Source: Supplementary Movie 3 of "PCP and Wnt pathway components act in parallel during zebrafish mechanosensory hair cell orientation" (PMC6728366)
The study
The authors ask how planar cell polarity (PCP) genes and Wnt pathway genes contribute to the orientation of mechanosensory hair cells in neuromasts, the small sensory organs of the lateral line in the skin. They compare wild-type fish with mutants of each group.

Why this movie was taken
It is one of a set of time lapses following hair cell orientation in living, anaesthetised fish of different genotypes. This one is a maternal-zygotic wnt11 (wnt11f1) mutant, 3 days post fertilization, carrying Tg(myo6b:β-actin-GFP), which labels hair cells with actin-GFP, including their actin-rich cuticular plates. Each hair cell has a long tubulin-based kinocilium at one pole of the cuticular plate; its position defines the cell's orientation. Single greyscale confocal panel, probably viewed top down as stated for the wild-type movie; the neuromast is probably primII-derived, but this is not stated for the movie. One frame every 30 min, printed clock 0 to 930 min. Scale bar 5 µm.

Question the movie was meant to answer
How do the orientations of neighbouring hair cells behave over time in this mutant?

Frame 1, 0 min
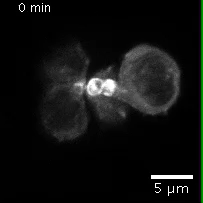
Hair cells of the neuromast detect water movement across the skin. Each narrows toward a small apical surface, where an actin-rich cuticular plate anchors the hair bundle, with the kinocilium at one pole. Deflecting the bundle toward the kinocilium excites the cell. In wild-type neuromasts, hair cells usually arise as sibling pairs from one progenitor division. Siblings typically take opposite orientations along a shared axis, so the organ senses flow both ways. Emx2 and Notch signalling set which direction each sibling adopts, while core PCP proteins such as Vangl2 align cells to the tissue axis. The movie tests whether neighbours can establish and hold coordinated orientations without maternal or zygotic Wnt11f1.

Two hair cells already have compact, strongly actin-GFP-positive plates, each just under 2 µm across and touching or nearly touching. Surrounding bodies are dimmer and rounded, and the largest tapers toward this apical cluster. A much weaker actin patch beside the pair may be the apex of a less mature cell. The kinocilium is tubulin-based and unlabelled, so an actin-poor gap should mark its place. One plate has a clear gap off-centre, on the side facing its partner; the other has only a faint notch, so its orientation is uncertain. Whether the two are siblings cannot be told from one frame.

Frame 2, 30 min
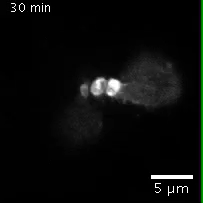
The two hair cells keep their apices paired and their apparent polarity, with no clear turning of either plate over 30 min. The cell bodies have all dimmed together, so the focal plane has probably moved apically, and brightness changes here cannot be read as actin gain or loss. The left cell still has its actin-poor zone on the side facing its partner, now bordered by a bright actin ridge that may be the stereocilia, which normally stand beside the kinocilium. Its partner keeps a small notch, off-centre and roughly toward the first cell. If that notch marks the kinocilium, the two would point broadly toward each other, but it is still too faint to be sure.

A thin dark line now separates the plates, perhaps the junctional border or a supporting cell process, though the new plane could also reveal it. The weak patch beside them now resolves as a discrete, narrow apex with dim actin, supporting the idea of a less mature hair cell. It shows no readable polarity yet.

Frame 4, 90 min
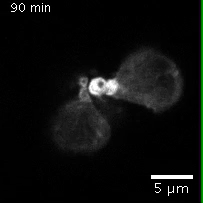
The more mature left hair cell keeps its polarity. Its actin-poor spot, probably where the kinocilium's basal body sits, is now a sharply round hole in the cuticular plate, still off-centre toward its partner. The cell bodies have brightened together, so the plane has probably moved basally from the bundle into the plate, which would explain the clearer hole without any actin rearrangement. The partner's plate now looks nearly uniform and its notch is gone, so the suggestion that the two face each other has lost support.

The weak patch I called one immature apex now reads as two, each about 1 µm across. One caps the neck of the rounded body below it; the other is a small ring with a nearly central dark spot. They may be a younger sibling pair, though no division was seen and a focal shift could have revealed the second. In young hair cells the kinocilium starts near the apex centre before moving to one edge, so the ring probably belongs to a cell not yet visibly polarised.

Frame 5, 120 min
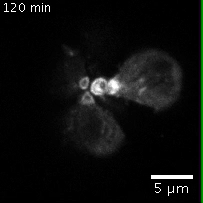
The two immature hair cells now have clearly separate apices, each with its own actin ring around an actin-poor centre. The caps that touched at 90 min are divided by a thin dark gap, one oval and the other a triangle atop its tapering body. A supporting cell process, unlabelled here, may have pushed between them, or their junction may be remodelling; a small focal shift could exaggerate the gap. A faint body has also appeared on the far side of the oval apex, probably that cell's own soma. This strengthens the case for two cells, perhaps siblings, with bodies on opposite sides. The rings suggest that actin is gathering at the junctional rim before the plate fills in. Neither dark centre is clearly displaced to one edge, so neither cell has a readable orientation.

The mature left cell holds its polarity, its hole still off-centre toward its partner. The partner's plate remains unreadable.

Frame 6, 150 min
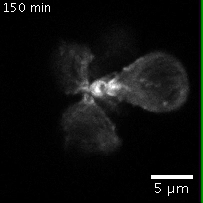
The second immature hair cell now shows its own soma, tapering along actin-lined edges to the point where its oval apex sat. This supports the 120 min reading of two young cells with bodies on opposite sides of their apices. Its ring is no longer visible, but that is unlikely to be actin loss: the somata are clearer overall, so the plane probably passes through its neck, below the apical surface. The other young cell's triangular cap is now a smaller, rounder ring, through remodelling or the same shift in depth. Its dark centre is not convincingly displaced, so neither young cell has a readable orientation.

The mature left cell still holds its polarity, its actin-poor spot on the side facing its partner. The partner's plate is no longer uniform: an actin-poor cleft again indents it, roughly toward the first cell. That revives the possibility that the two face each other, but the cleft is irregular and could come from a tilted or deeper section, so it needs to persist.

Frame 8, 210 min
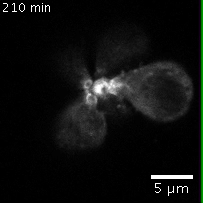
The mature left cell's plate is probably turning within the organ. Its actin-poor spot has moved stepwise since 150 min: it lay toward the partner, tilted to the oval apex's side, and now sits toward the triangular cell's flank, though still on the partner's half. The spot has travelled very roughly 65° since 90 min, with the brightest actin staying opposite it, while the line joining the two plates turned by less than 5° and the partner's soma swung by only about 10°. Tilt or focus would not readily give such an orderly drift in a plate that stays round, so real reorientation is the better reading. "Holds its polarity" therefore no longer applies. The partner's plate is now mottled and its cleft has not persisted, so the facing arrangement remains unsupported.

The two young hair cells both show a closed actin ring around a darker, roughly central zone, each about 1 µm across. The oval apex's ring, missing at 150 min, has returned while its soma has dimmed, so the plane had probably cut its neck and actin was not lost. Neither immature cell has a readable orientation yet.

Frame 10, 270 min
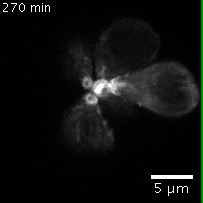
The mature left hair cell keeps its actin-poor zone in the new position, between its partner and the triangular cell's flank, and a bright actin bar now borders it, probably the stereocilia beside the kinocilium's site. The bar stood nearly square to the line between the plates in the first hour; it has since turned by very roughly 40°, in the same sense as the spot. Bar and spot moving together, and staying there while the triangular cell's soma has swung back the other way, make true reorientation of an already mature plate the likely explanation; tilt alone would not turn both. The partner's apex is a pale wedge running into its neck, probably cut obliquely, so its orientation stays unreadable.

The two young cells now have rounder, cleaner rings, and the faint actin that linked them is gone. Their centres are barely farther apart, so the junction may have been remodelled, or the plane has moved. The triangular cell's ring looks thicker on the side away from its probable sibling, with its dark centre slightly nearer that sibling. This could be a first sign of kinocilium displacement, but it must persist. The other ring's hole is only slightly off-centre.

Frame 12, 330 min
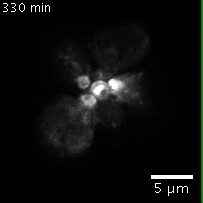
The two young hair cells are probably maturing: both apices have widened since 270 min, to roughly 1.5-1.8 µm, and actin now occupies much of their once-dark centres, as expected when a cuticular plate assembles inside the junctional ring. The partner's soma has almost left view, so a more apical plane could exaggerate this filling. The triangular cell's actin-poor spot now lies off-centre, toward its probable sibling and away from the mature pair. That revives the 270 min hint of kinocilium displacement, although the spot looked nearly central in between, so polarity is tentative. The other young cell remains unreadable.

The mature left cell keeps its bright crescent, probably stereocilia, beside an actin-poor zone, and this direction has changed little for about 90 min, so the turn has slowed. The spot no longer points at the partner, because the line joining the two plates has itself tilted the other way by very roughly 20-25° since 240 min. Its axis now lies well over 50° off that line. The partner's plate is compact and intensely actin-rich again; a dark gap beside it could be its kinociliary pole or merely space between cells.

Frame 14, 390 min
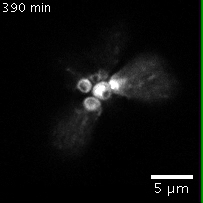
The mature left hair cell is holding the direction it reached after its earlier turn. Its actin-poor spot is again a sharply round hole on the same side of the plate, still flanked by bright actin, probably stereocilia. That direction has now lasted more than two hours, so the plate can settle without Wnt11f1, but it has settled far from its partner: the axis lies roughly 70° off the line joining the two plates. The partner's apex now runs into a large tapering soma, so it is probably cut obliquely and remains unreadable.

One cell of the young pair is beginning to polarise. Its dark spot, which grew clearer at 360 min, now lies off-centre within the ring, on the side away from the mature pair and partly toward the triangular cell, with a thicker actin crescent opposite. That fits a kinocilium moving to one edge. The triangular cell's apex is filled fairly evenly with actin, consistent with cuticular plate assembly, and its 330 min off-centre spot is now too weak to read.

A third group of hair cell apices is emerging. A small, dim actin ring has become clearer next to the open-centred cell, and a fainter actin patch lies on its other side, next to the mature partner. These could be immature hair cells, or faint neighbours brought into focus.

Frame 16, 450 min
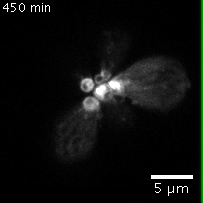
A third pair of immature hair cells is probably present: the dim ring I noted at 390 min and the patch beside it now resolve as two small apices, each about 1 µm across. One is a thin junctional ring with an open centre, lying next to the older open-centred cell. The other meets the tip of a faint soma and lies next to the mature partner. They resemble the first young pair at about 120 min, when actin outlined the rim before the plate filled. No division was seen, so they may have been revealed by focus rather than newly formed, and whether they are siblings is unknown.

The older open-centred cell seems to be assembling its cuticular plate, because actin now occupies much of its centre and leaves a smaller gap. The gap stays where it was at 390 min, mainly on the side away from the mature pair and only partly toward the triangular cell, so kinocilium displacement is becoming more credible. The triangular cell's darker spot is too weak to read.

The mature left cell keeps its actin-poor side and bright bar, though the hole's edge has blurred. Its partner's plate looks broader, but is still unreadable beside its larger visible soma.

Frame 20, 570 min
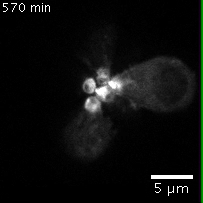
The third pair's two apices are circling each other. The line joining them has turned by roughly 45° since 450 min, at about 10-15° per half hour and slowing, so the outer apex now lies beyond its neighbour instead of beside the mature partner. The lines joining the first young pair and the mature pair turned by only about 5°, so this is local rearrangement and not rotation of the whole organ. Wild-type siblings often exchange places soon after birth, in about 75 min on average [PMC7806267]; if these are siblings, this turn is slower. The outer apex merges with its neck, so changing depth could still contribute.

The first young pair is becoming polarised. The open-centred cell has kept its actin-poor spot off-centre for three hours, mainly on the side away from the mature pair. The triangular cell's spot has lain nearest its sibling for the last hour or so, with thicker actin opposite. Persistent spots fit kinocilia moving to one edge as the plates fill, but the axes are not clearly opposite or aligned.

The mature left cell keeps its actin-poor side, creeping perhaps another 10-20° in the same sense as its earlier turn.

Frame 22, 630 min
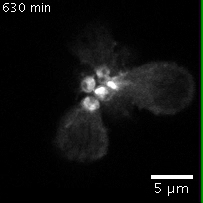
The third pair's apices have paused near the arrangement they reached by about 570 min. Their joining line swung a little further at 600 min and back again, so the net turn over the last hour is negligible, but the roughly 50° gained since 390 min has been kept, which favours a real rearrangement over a passing change in depth. The outer cell's apex is now a distinct ring rather than a patch merging with its neck. Its actin-poor hole lies slightly off-centre, with thicker actin on the side toward the open-centred cell. This could be early kinocilium displacement, but it is clear only in this frame; the inner cell is still a thin ring with no readable orientation.

The first young pair looks more securely polarised. The open-centred cell's spot has stayed on the side away from the mature pair for about four hours, now opposite a thick actin crescent. The triangular cell's spot remains nearest its sibling. Their apparent axes diverge by very roughly 110-120°, so they are neither parallel nor cleanly opposed, whereas wild-type siblings usually end up opposed.

The mature left cell keeps its orientation. Its partner shows a compact actin bar, perhaps stereocilia, but no clear kinociliary gap.

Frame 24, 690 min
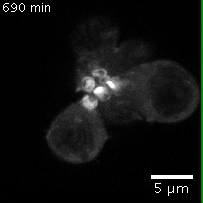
The third pair has resumed turning, faster than before. The line joining its apices swung by very roughly 50° in this hour, in the same sense as earlier, so the outer apex is moving round toward the open-centred cell and the inner one toward the mature partner. The other pairs kept their places, and each step was small compared with the distance between the two cells, so they can be followed with reasonable confidence. Two dim somata beyond the pair are clearer and may belong to it. The outer apex is a thin oval ring, about 1.8 by 1 µm, so its 630 min off-centre hint is not secure.

The partner in the mature pair begins to show a readable polarity. Its bright bar, probably stereocilia, has stayed on the side facing the first cell for an hour, with dimmer apical actin behind it, toward its own soma. If the kinocilium is there, the partner points away from the first cell, with the two axes roughly 90-100° apart. Wild-type siblings instead face each other. An obliquely cut neck could also give that dim zone.

The open-centred cell's plate is filling, and its actin-poor zone is a weaker arc away from the mature pair. The triangular cell's notch has turned by very roughly 30°, from nearest its sibling to between that sibling and the mature left cell.

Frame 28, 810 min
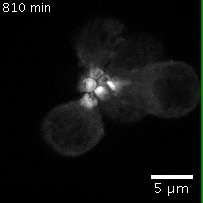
The third pair has nearly exchanged places. Its joining line turned by very roughly another 15-20° since 690 min, making well over 100° since 390 min. The outer apex, which began next to the mature partner, now lies next to the open-centred cell, while the inner apex has moved to the partner's side. A soma tapers into the outer apex and a dark boundary separates the two cells, supporting two distinct cells. In wild type the whole exchange averages about 75 min and comes before bundles form; loss of the core PCP protein Vangl2 lengthens it [PMC7806267]. About seven hours here therefore looks prolonged, though one pair cannot tie that to Wnt11f1. The inner apex is a clear ring, but neither cell is convincingly polarised.

The mature partner's actin bar has stayed on the side facing the first cell for two more hours, with the dimmer apical zone still behind it. This strengthens the reading that it points away from that cell, although its oblique neck still limits certainty. The first cell's axis is also unchanged, so the two stay divergent but stable.

The triangular cell's notch remains between its sibling and the mature left cell, though less crisp. The open-centred cell now has a complete junctional ring around a filled plate, with only a weak darker arc away from the mature pair, so its polarity is less clear.

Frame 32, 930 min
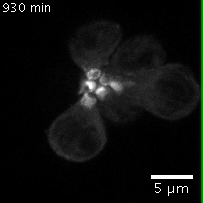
The open-centred cell of the first young pair now has its clearest polarity, correcting the 810 min impression that it was fading. Its plate has reopened as a distinct actin-poor hole, probably the kinocilium's site, opposite a thick actin crescent. The hole has stayed away from the mature pair but drifted modestly toward its probable sibling. That sibling, the triangular cell, keeps its notch on the side toward the mature left cell, so the two axes now look closer to opposite than the rough 120° at 630 min. The open-centred plate may have turned, or its kinocilium may still be settling; depth could contribute.

The third pair's outer apex has a thicker actin ring, consistent with maturation, but neither member is clearly polarised and the pair has not turned further.

The mature left cell's axis is unchanged, while its partner's bar has blurred. In this mutant, individual cells evidently polarise without Wnt11f1, yet the pairs' axes do not line up convincingly; one movie cannot prove the cause.

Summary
Each hair cell gathers actin into a cuticular plate at its narrow apex. The kinocilium's off-centre position sets which flow direction excites the cell. This mutant neuromast began with one mature pair of plates (0 min). A second pair grew from small apices (90-210 min) into wider, actin-filled ones (330 min), and a third emerged from 390 to 450 min; no divisions were seen. Junctional rings came first and plates filled later. Actin-poor spots then moved off-centre in the second pair: in the open-centred cell from about 390 min, in the triangular cell from about 510 min.

Orientations and positions both changed. The mature left cell's plate turned by roughly 65-70° between 90 and 240 min, then crept another 10-20° by about 570 min and held. Its partner became partly readable only late. The third pair's joining line turned by very roughly 120° between 390 and 840 min, so its two cells exchanged places.

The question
The movie answers partly: hair cells acquire an orientation without Wnt11f1, but neighbours do not settle onto one shared axis, and orientations change over time. The left plate turned in a cell that was already polarised. Because the line between the mature plates tilted the other way by roughly 30-40°, its spot went from facing its partner to lying far off that line. The partner's bar then suggests that it points away, with the two axes roughly 90-100° apart (690-900 min). The triangular cell's notch also turned, by roughly 30-50° between 540 and 690 min. The second pair diverged by roughly 110-120° at 630 min and was closer to opposite at 930 min, so opposition within a pair may be retained while alignment between pairs is poor. The study's wild-type movie looks different: three pairs line up in two rows, with mature siblings' actin-poor sides broadly facing each other along a shared axis. Unlabelled kinocilia, shifting depth, unproven sibling identity and one fish per genotype still prevent assigning these patterns to loss of Wnt11f1.

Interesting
First, the third pair exchanged places over about seven hours, with a pause near 600 min and a faster phase from 630 to 690 min, while other pairs' joining lines moved much less. In wild type the exchange averages about 75 min, and it is prolonged in vangl2 mutants [PMC7806267]. In the wild-type movie the new pair's line turned by no more than about 10°, although only around half of wild-type pairs exchange at all. A prolonged exchange could be a Wnt11f1 effect. Confidence is high for the turn and low for the cause. Film many newborn pairs every few minutes in both genotypes, with membrane and nuclear labels.

Second, a mature plate can still turn. The left cell's spot and bar rotated in the same sense while the pair's joining line stayed nearly still until 240 min. Confidence is moderate to high, because depth changes and the basal body is unlabelled. Track basal bodies and kinocilia in z-stacks, and ask whether nearby junctions or newly arriving pairs drive the turn by ablating the new pair.

Third, dark gaps opened between young apices (90-120 min) and remained at 930 min. Supporting cell processes may wedge siblings apart and help orient them. Confidence is low, because supporting cells are unlabelled. Image a supporting cell membrane marker with a junction marker, then ablate individual supporting cells and follow the neighbouring plates.

